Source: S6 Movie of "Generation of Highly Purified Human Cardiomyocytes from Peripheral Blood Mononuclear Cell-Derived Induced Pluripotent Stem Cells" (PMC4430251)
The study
The authors reprogram T cells from the blood of a female donor into iPS cells with retroviral OCT3/4, SOX2, KLF4 and c-MYC, differentiate them towards cardiomyocytes with bFGF, activin A and BMP-4, compare ways of purifying the cardiomyocytes (magnetic sorting or glucose-free lactate medium), and test the function of the resulting cells.

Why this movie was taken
It is part of the functional tests. Cells were loaded with the calcium indicator fluo-4 AM (10 µmol/L), whose fluorescence rises when cytosolic calcium rises, and imaged at room temperature on a laser scanning confocal microscope (488 nm excitation, emission above 500 nm) in high-frequency frame-scan mode. There is one panel. The image is in false colour; the scale is not given, but blue, green and red probably run from low to high fluorescence. No electrical pacing or drug is mentioned for this movie. Frame interval and pixel size are not stated, and no clock or scale bar is visible in the frames supplied.

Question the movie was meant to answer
How does cytosolic calcium behave over time and across the cell in an iPS cell-derived cardiomyocyte?

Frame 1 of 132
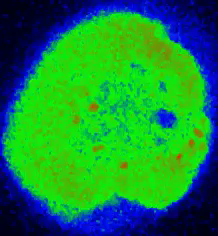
This is a human iPS cell-derived cardiomyocyte loaded with fluo-4, so its fluorescence reports cytosolic calcium. The notched outline leaves open that it is a few tightly joined cells. In cardiomyocytes generally, an action potential opens L-type calcium channels, and the entering calcium triggers ryanodine receptors to release more from the sarcoplasmic reticulum. SERCA and the sodium-calcium exchanger then clear it, letting the myofilaments relax. iPS-derived cells are usually immature, with few or no T-tubules, and often fire spontaneously. With no pacing mentioned, the recording asks whether this cell cycles its calcium by itself, and whether release is synchronous, travels as a wave or stays local.

The cytosol now gives an intermediate signal nearly everywhere, somewhat higher in a broad peripheral band and lower in the centre, with no sharp front crossing the cell. One frame cannot separate rest from the rising or falling part of a transient, and fluo-4 intensity also depends on dye content and cell thickness. The small bright spots are probably dye trapped in organelles, though local calcium release is possible; spots that persist would favour trapping. The round, dim inclusion excludes dye and is probably a vacuole or lipid droplet, since fluo-4 usually enters nuclei.

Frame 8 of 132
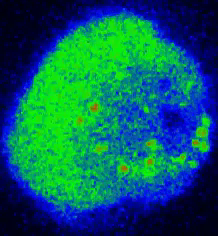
The cell is now clearing a calcium transient, and it does so unevenly. Fluo-4 first rises slightly on the side away from the vacuole, peaks around frame 3, then falls. The fall begins around the vacuole and in the adjacent centre, spreads through that flank, and reaches the opposite flank last, which is still fairly high. So frame 1, which I called intermediate, was close to the peak.

SERCA and the sodium-calcium exchanger are probably doing the clearing. The late rise and late fall on the far side suggest that release crossed the cell from the vacuole side, but the onset was not recorded, and slower local uptake could also explain the lag.

The bright spots persist as the cytosol dims, favouring dye trapped in organelles over brief release events. Others appear beside them, probably unmasked or moved into focus. The lower notch flattens as calcium falls there, consistent with relaxing myofilaments, while the upper notch, next to cytosol that is still calcium-rich, remains. The vacuole shifts outward, but more than half of that shift comes by frame 3, before calcium falls steeply around it, so relaxation of the whole cell does not fully explain it.

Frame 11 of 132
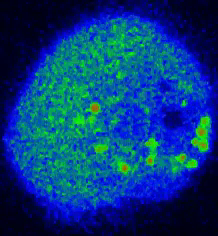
The cell is now clearing calcium from the flank opposite the vacuole, the last part to hold it. Fluo-4 falls there steadily from frame to frame along nearly the whole flank, while the centre and vacuole side, already low, change little. The gradient across the cytosol therefore shrinks, though this flank stays slightly higher. A fixed difference in thickness or dye content cannot explain most of that gradient, because it would not fade this way. The flank is lagging in the same transient, and with the onset unseen, late release and slower uptake both remain possible.

The upper shoulder rounds out and the margin beside it smooths as calcium falls, which further supports relaxation of the myofilaments.

Most bright spots stay in place at much the same signal, as trapped dye would. One in the lagging flank fades with the surrounding cytosol; it probably drifted out of focus as the cell relaxed, or was partly reporting local calcium.

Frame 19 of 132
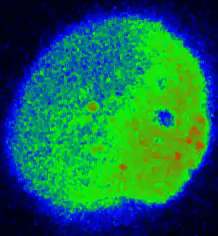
The cell has refilled and fired again: after fluo-4 settles to a low, nearly uniform level by frame 18, a second large calcium release fills the vacuole side within about one frame, while the opposite flank has only begun to rise. This lag at onset supports late release as a cause of that flank's late decline in the first transient. The raster scan may slant the front, but cannot readily explain the side-to-side delay. Calcium-induced release probably carries the signal inward, perhaps after an action potential, as these cells often lack T-tubules.

Before this, two regions on the vacuole side brighten and fade without engulfing the cell. One, near the margin above the vacuole, flickers over frames 12–16. The other is a broad band through the lobe below the vacuole at frame 16, which shrinks toward the lower margin and fades over frames 17–18. They are probably local ryanodine receptor releases during sarcoplasmic reticulum reloading; neither visibly ignites the large one.

The vacuole and nearby dye-filled spots shift inward and the margin notches again, indicating that contraction has begun.

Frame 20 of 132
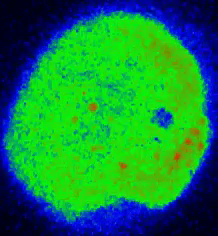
The calcium release has now reached the flank opposite the vacuole, so the whole cell is engaged about one frame after the vacuole side filled. Fluo-4 rises steeply across that flank, while around the vacuole and along the lower centre it has already slipped below its frame 19 level. One side is thus starting to clear calcium as the other is still loading, which strengthens the case for delayed release in the lagging flank.

The upper shoulder on the vacuole side climbs further, whereas the centre stays patchy and lower than most of the surrounding cytosol. This resembles the rim-high pattern of frame 1, so the two transients probably share a route. Surface calcium entry triggering peripheral release, with weaker spread inward, would fit a cell lacking T-tubules, but fewer release sites or less dye in the centre could also contribute.

The vacuole moves slightly further inward and the lower notch persists, consistent with continuing contraction.

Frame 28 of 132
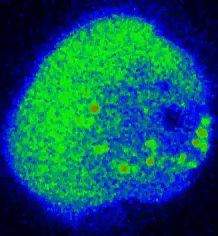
The cell is completing its second calcium transient in the same order as the first. Calcium keeps rising in the flank opposite the vacuole until about frames 23–24, while the centre and vacuole side are already declining; between frames 25 and 27 the vacuole side drops steeply, and by frame 28 only the top and opposite flank stay raised, much as in frame 8. This flank peaked near frame 3 last time, so the cycle lasts roughly 20 frames, consistent with spontaneous beating.

Its lag grows from about one frame at onset to several at decline. Late release alone therefore probably does not explain the asymmetry; prolonged release or weaker SERCA and exchanger clearance there may add to it.

The vacuole makes most of its outward return by frame 24, before the steep drop. It therefore does not report relaxation of the whole cell; the earlier calcium decline beside it, or force from the later-contracting flank, probably moves it. The lower notch flattens with the drop itself, as relaxation would do. The bright spots around the vacuole side stand out again without fading like the cytosol, which further supports dye trapped in organelles.

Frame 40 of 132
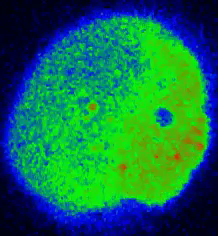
The cell has fired a third time from the same side, about 21 frames after its second release, which strengthens the case for a regular spontaneous rhythm. The lagging flank first finishes clearing: fluo-4 falls quickly there until about frame 32, then more slowly to a nearly uniform low by frames 36–38. By frame 40 calcium is high throughout the vacuole side, while the opposite flank is only partly raised. That flank's lower part leads its upper part, though scan timing could contribute to this slant.

During the rest, small patches again come and go near the margin above the vacuole (frames 32, 36 and 38) and along the lower edge (frame 36). Their return to the same regions suggests excitable clusters of ryanodine receptors. At frame 39, immediately before the large release, a new patch brightens in the outer part of the lobe below the vacuole. It could help start the beat, but earlier patches in that lobe died out, so an action potential remains a likely trigger.

The vacuole moves inward and the lower notch deepens, indicating renewed contraction.

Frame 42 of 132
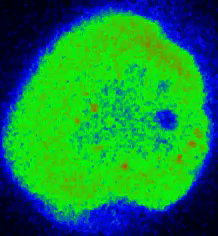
The third release has now recruited the whole cell, and the side that fired first is already clearing. Fluo-4 rises steeply in the flank opposite the vacuole within one frame and climbs a little further by frame 42. Below the vacuole and in the adjoining centre it falls over the same two frames, while the upper shoulder stays high. The sequence repeats the second transient, so a consistent route is likely.

The centre beside the vacuole was well filled at frame 40 and is patchy now. This weakens my frame 20 suggestion of poor inward spread: part of this rim-high pattern comes from early decline, probably through shorter release or faster uptake there, although contraction could also change the depth sampled.

The upper shoulder develops a notch and the lower one widens, as expected from contraction. The late-filling flank and its lower corner extend outward, perhaps as contracting regions displace cytoplasm, though brightening of the thin edge exaggerates this.

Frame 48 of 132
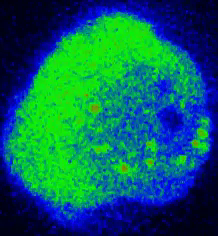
The cell is now clearing its third transient, with a high phase that ends abruptly on the vacuole side. Calcium edges up in the opposite flank to a peak near frames 44–45, while the lower vacuole side declines only slowly. Fluo-4 then drops there between frames 45 and 47, the upper shoulder follows, and by frame 48 the opposite flank is falling but still raised. My frame 42 "clearing" was therefore only a mild early decline.

The decline comes about 21 frames after the second one, as the release did, supporting a regular beat. The plateau could reflect continuing calcium entry or release that balances removal, with SERCA and the exchanger prevailing once it stops, although dye saturation and the colour scale could exaggerate the step. Since one shared membrane repolarization should end entry almost everywhere together, local release or uptake probably also shapes the lag.

The lower notch flattens as the lobe loses calcium, consistent with relaxation. The vacuole has already made more than half of its outward return by frame 45, again ahead of the steep drop. Two spots below the vacuole brighten as the cytosol dims, so they probably move into focus rather than merely being unmasked.

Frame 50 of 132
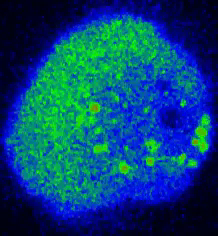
The cell is now removing most of the remaining calcium from its late-firing flank. Fluo-4 falls there clearly in each of the two frames, while the already low vacuole side and centre lose only a little more, so the difference between the two sides shrinks, as it did around frames 8–11.

Within the flank, the outer margin and lower part drop ahead of the inner band and top. Scan timing could contribute to the top-to-bottom slant but not readily to the edge-to-interior difference. Sodium-calcium exchange at the surface membrane would favour early clearing near the margin, alongside SERCA uptake throughout, although the thinner edge could also exaggerate its fall.

The upper notch smooths, the lower notch becomes shallower and the vacuole becomes rounder, consistent with myofilaments relaxing as calcium leaves. Small spots in the centre and beside the vacuole stand out more; they are probably dye-filled organelles unmasked or coming into focus, though local release is not excluded.

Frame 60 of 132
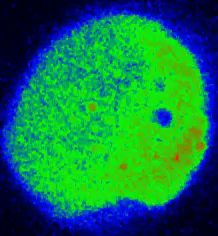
The cell has emptied, rested and fired a fourth time, again from the vacuole side and about 20 frames after the third release, so its spontaneous rhythm is holding steady. Fluo-4 falls quickly in the lagging flank until about frame 53, then drifts to a nearly uniform low by frames 57–58.

This release is caught as it starts. A patch in the lobe below the vacuole strengthens over frames 57–58, and at frame 59 calcium floods that lobe and a strip along the lower edge while the upper cell and most of the opposite flank are still low. A separate small patch flares near the margin above the vacuole. By frame 60 calcium is high throughout the vacuole side and partly raised opposite, the flank's lower part leading. If the raster runs downward it could hide an early upper rise, but it does not explain why the opposite flank stays low level with the flooded lobe.

Local ryanodine receptor release in this lobe may therefore help start the beat. In pacemaker cells such release drives inward sodium-calcium exchange current that hastens the action potential, and local releases are reported to activate the membrane clock in iPS-derived cardiomyocytes too [PMC13466060]; voltage is not recorded here. The vacuole moves inward and the lower notch deepens as contraction begins.

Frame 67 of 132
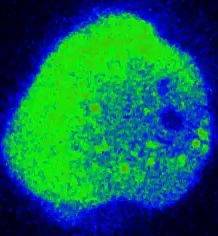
The cell carries its fourth transient from full recruitment into decline, on nearly the same schedule as the third. Calcium floods the flank opposite the vacuole within one frame and peaks there around frames 63–65, while the centre and vacuole region decline slowly. Fluo-4 then drops steeply across the vacuole side between frames 65 and 67, whereas the top and opposite flank stay high. This repeated late step makes random variation in uptake unlikely; stable regional differences in release duration or clearance fit better.

The strongest signal in the lobe below the vacuole, where this beat began, fades by frame 62 to discrete spots that persist. It therefore combined a transient cytosolic rise, probably ryanodine receptor release, with steadier signal, probably from dye-filled organelles.

The lower notch becomes shallower as calcium falls beside it, while the upper notch, beside cytosol still rich in calcium, remains, so relaxation looks regional. The vacuole is a poorer guide: it moves outward mostly by frame 64, before the steep drop.

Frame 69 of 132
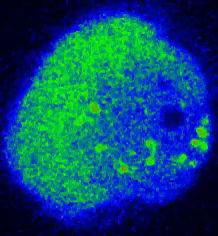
The cell is now clearing calcium from its late-firing flank, while the vacuole side nears its resting level. Fluo-4 falls in that flank in both frames, and the upper shoulder, still high at frame 67, drops with it. The outer margin and lower flank again fall ahead of the inner band and top, as they did around frame 50. Because this pattern repeats, chance is an unlikely cause; sodium-calcium exchange at the surface alongside SERCA uptake would fit, although the thin edge still exaggerates the early fall.

The upper notch smooths as its neighbouring cytosol loses calcium, and the lower notch becomes shallower. That sequence supports regional relaxation, though the shape also reflects pull from the rest of the cell.

Below the vacuole, two bright spots become joined by a curved strand that sharpens while the surrounding cytosol dims. It is probably an elongated dye-filled organelle, unmasked or brought into focus by relaxation, rather than a calcium release.

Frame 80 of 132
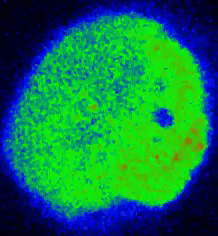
The cell has reset and fired a fifth time from the vacuole side, 20 frames after the fourth release at the same stage, so its unpaced rhythm remains regular. Fluo-4 falls quickly in the lagging flank until about frame 73, then drifts to a nearly uniform low by frames 76–78, the interval in which SERCA probably finishes reloading the sarcoplasmic reticulum.

The start is caught again. Over frames 77–78 a faint diffuse patch rises around the dye-filled spots in the lobe below the vacuole, and at frame 79 calcium floods that lobe up to the vacuole's lower edge and along the lower margin, while the upper cell and most of the opposite flank remain low. This repeats frame 59, which strengthens the case that ryanodine receptor release there helps start the beat, though a downward raster could sharpen the flat upper limit.

By frame 80 the opposite flank is raised throughout, but its outer margin and upper part are lowest. A fast calcium wave from the lobe would fit, as would an action potential with weaker or later release on that side; desynchronised release is known in iPS-derived cardiomyocytes without an organised tubular network [PMC10060306]. The vacuole moves inward and the lower notch deepens, showing contraction.

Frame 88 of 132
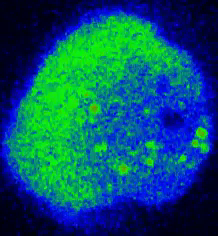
The cell takes its fifth transient from full recruitment into decline on the schedule of the third and fourth. Calcium fills the flank opposite the vacuole within one frame and peaks there around frames 84–85, then fluo-4 drops steeply across the vacuole side between frames 85 and 87. By frame 88 only the top and opposite flank stay raised. The peaks have become slightly lower with each beat, on both sides, while the resting level has barely changed. The persistent bright spots dim as well, so dye loss or bleaching probably contributes, although a smaller release each beat is not excluded.

The early-firing side itself clears in steps: cytosol beside the vacuole and in the centre declines from frame 81, while the lower lobe holds its calcium until about frame 85. Firing first therefore does not alone set when a region clears; local differences in release duration or uptake probably contribute.

The lower notch becomes shallower while the upper notch beside calcium-rich cytosol persists, repeating the regional relaxation; the vacuole returns outward mostly before the steep drop. A second, smaller dim inclusion lies above the vacuole, as in earlier beats, probably another vacuole or lipid droplet.

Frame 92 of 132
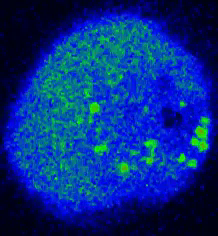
The cell is now emptying its late-firing flank, bringing the fifth transient close to rest. Fluo-4 falls there most between frames 88 and 90 and more slowly to frame 92, while the vacuole side, already low, changes little, so the side-to-side gradient largely disappears. A slowing decline fits SERCA and the sodium-calcium exchanger, which generally remove calcium more slowly as its level drops, although the unknown colour scale prevents a rate estimate.

The large bright spot at the flank's inner border dims partly with the cytosol but remains distinct, so it probably combines trapped dye with signal from cytosol above or below it. Below the vacuole, the strand linking two spots reappears as it did at frame 69, supporting a lasting dye-filled organelle. Spots along the vacuole-side margin also become clearer, probably by moving into focus.

As calcium falls, the upper notch fills out and the lower lobe draws back so that the lower notch becomes shallower, again consistent with relaxing myofilaments. The vacuole and the margin beside it hardly move, having already returned.

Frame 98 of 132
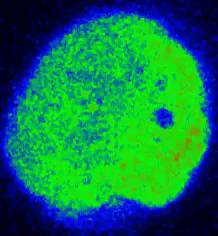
The cell has fired a sixth time, and the release is again caught as it starts: at frame 97 the lobe below the vacuole is flooded with calcium while the upper cell and most of the opposite flank are still low, as at frames 59 and 79. One frame later the vacuole side is full and the opposite flank partly raised. If the raster runs downward, it could explain the flat upper limit just below the vacuole, but not the contrast between sides at the same level. Three starts in the same lobe make it a likely origin, with ryanodine receptors probably recruiting their neighbours in a fast calcium wave. An action potential may still speed the spread.

A patch flares in the same lobe at frame 95, and weaker, more diffuse signal remains there at frame 96. It marks an excitable site, but the bright flare does not itself grow continuously into the release.

The beat comes about 18 frames after the last, so the rhythm is less fixed than I said; an early local release could explain this. The vacuole moves inward and the lower notch deepens as contraction begins.

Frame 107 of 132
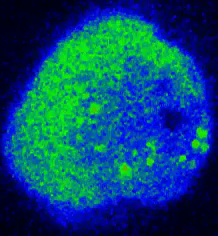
The cell recruits its sixth transient fully, then clears it on the usual route. Calcium fills the flank opposite the vacuole by frame 99 and stays high there through frames 101–105, while the centre declines from frame 99. The lower lobe, where release was first caught, holds its calcium until about frame 103; the vacuole side then drops steeply between frames 104 and 106, as the opposite flank begins to fall.

That drop comes about 18–19 frames after the fifth beat's, nearly matching the 18-frame interval between the releases. The whole transient is therefore early, and its high phase is close to the usual length in both flanks. An early start, perhaps from the local activity in the lobe, seems to have been followed by membrane repolarization and clearance at their usual delay, though voltage is unrecorded.

The vacuole itself dims with the cytosol, so much of its signal probably comes from calcium-rich cytosol above or below it. It moves outward mostly by frame 101, while calcium is still high. The lower notch becomes shallower with the later drop while the upper persists, again showing regional relaxation.

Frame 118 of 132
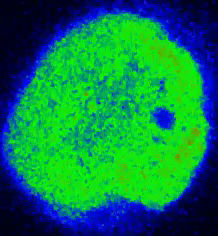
The cell has cleared its sixth transient, rested and fired a seventh time. Fluo-4 falls fastest in the lagging flank between frames 107 and 109, then slows to a nearly uniform low by frames 113–114. Release begins after frame 116: at frame 117 it already fills the whole vacuole side, from the upper shoulder to the lower lobe, while the opposite flank is only beginning to rise. By frame 118 it has reached the whole cell, with the vacuole side highest and the opposite flank's upper outer part lowest.

That is again roughly 20 frames after the previous release, so the early sixth beat apparently reset the rhythm: a membrane clock that ignored it would have fired nearer frame 120. Local release and membrane excitation are probably coupled, perhaps through sodium-calcium exchange.

During the rest, a diffuse patch rises in the lower lobe at frame 114 and is gone at 115. At frame 116 signal rises again near that lobe's outer margin, and a second patch appears just inward of the vacuole. Excitable release sites therefore extend beyond the margin, though neither is shown igniting the beat. The vacuole moves inward and the lower notch deepens, showing contraction.

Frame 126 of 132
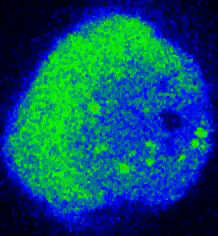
The cell takes its seventh transient from full recruitment into decline along the usual route. Calcium fills the flank opposite the vacuole by frame 119 and stays high there through about frame 123, while the centre is already declining. The lower lobe softens from frame 121, then fluo-4 drops steeply across the vacuole side between frames 124 and 126. By frame 126 the opposite flank is falling too, its outer margin ahead of the inner band.

The drop comes about 19–20 frames after the sixth beat's, as the release did, so the high phase keeps roughly its usual length. Start and end of the transient shift together from beat to beat, which fits a release and clearance sequence that runs its course once triggered, and the later rhythm follows the timing set by the early sixth beat.

The vacuole returns outward mostly by frame 122, ahead of the steep drop. The lower notch then becomes shallower while the upper persists, repeating regional relaxation. Below the vacuole, the strand between two spots returns at frame 125 as cytosolic calcium falls, further supporting a lasting dye-filled organelle.

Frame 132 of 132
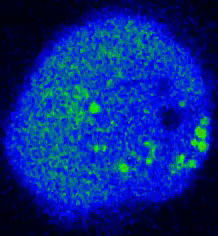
The cell finishes clearing its seventh transient and ends the recording at rest. Fluo-4 falls fastest in the lagging flank between frames 126 and 128, then slowly to a low, nearly uniform level by frames 131–132, with a slight excess left in the flank's inner band. This matches earlier beats and again fits SERCA and sodium-calcium exchange slowing as calcium runs down. No eighth release occurs, but at 18–21 frames per cycle none is due yet.

Both notches flatten and the outline becomes smooth and rounded. The notches therefore probably come from contraction rather than cell borders, which makes my frame 1 idea of several joined cells less likely.

Spots along the vacuole-side margin emerge and hold steady over several frames, and the strand persists, as dye-filled organelles coming into focus would. These spots are dimmer than at the start of the recording, as the transient peaks were, while the resting cytosol is not, so dye loss probably explains part of the fading.

Across the movie, the cell cycles calcium without mentioned pacing, releasing first on the vacuole side, often in the lobe below the vacuole, and clearing last opposite; without voltage, the pacemaker remains unproven.

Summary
This iPS-derived cardiomyocyte repeatedly releases and clears calcium without mentioned pacing. Fluo-4 reports seven transients: the first is near its peak at frame 1, and six further releases are first seen at frames 19, 40, 59, 79, 97 and 117, about 18–21 frames apart. Calcium rises first on the vacuole side, in three beats visibly in the lobe below the vacuole, and fills the opposite flank about one to two frames later. The vacuole side then drops steeply, while the opposite flank stays high for several more frames (frame 28). The cytosol returns to a low, nearly uniform level before each new release and at frame 132. Peaks decline slightly from beat to beat, as do the persistent spots, probably in part from dye loss.

As calcium rises, the outline notches and the vacuole jumps inward, consistent with contraction. The notches smooth out as calcium falls, but the vacuole returns mostly while calcium is still high, so its position does not simply report relaxation. In iPS-derived cardiomyocytes generally, calcium entry and ryanodine receptor release produce the transient and SERCA refills the store [PMC3069979]; this probably operates here, with sodium-calcium exchange helping removal. Small patches that brighten between beats are probably local releases. Persistent spots are probably dye-filled organelles.

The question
The movie answers this partly. It clearly shows that cytosolic calcium cycles repeatedly through the whole cell, but not synchronously. Frames 19–20, 40–42, 59–61, 79–81, 97–99 and 117–118 show the vacuole side leading; frames 28, 67, 88 and 126 show the opposite flank clearing last; frames 18, 58, 78 and 132 show the low state between transients. The missing frame interval prevents a beating rate or wave speed, and uncalibrated false colour prevents calcium concentrations or exact decay rates. Scan timing may distort the front. Without voltage, the movie cannot separate an action potential with uneven release from a fast calcium wave. It shows one cell, so it cannot establish what is typical.

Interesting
1. Local patches recur on the vacuole side (frames 12–18, 32–39, 57–58, 77–78, 95–96, 114–116), and three releases are caught starting in the lower lobe (frames 59, 79, 97). Excitable ryanodine receptor clusters there may help pace the cell. I am fairly confident in local release and in the lobe's lead, less in pacing, and a downward scan could hide an early rise in the upper cell. Simultaneous voltage and fast calcium imaging, with ryanodine or sodium-calcium exchange block and a rotated scan, would test this.

2. The opposite flank lags more at decline than at onset, in every beat with a recorded onset. Release duration or clearance probably differs by region. The pattern is firm, the cause uncertain. A ratiometric indicator, partial SERCA inhibition, and SERCA and ryanodine receptor staining of the same cell would help.

3. The sixth release comes about two frames early, its decline comes early by nearly as much, and the next release follows the new timing. Local release may have reset the rhythm, with the transient then running its usual course. Confidence is low, from one event. Triggering local release by calcium uncaging at different phases, while recording voltage, would test it.

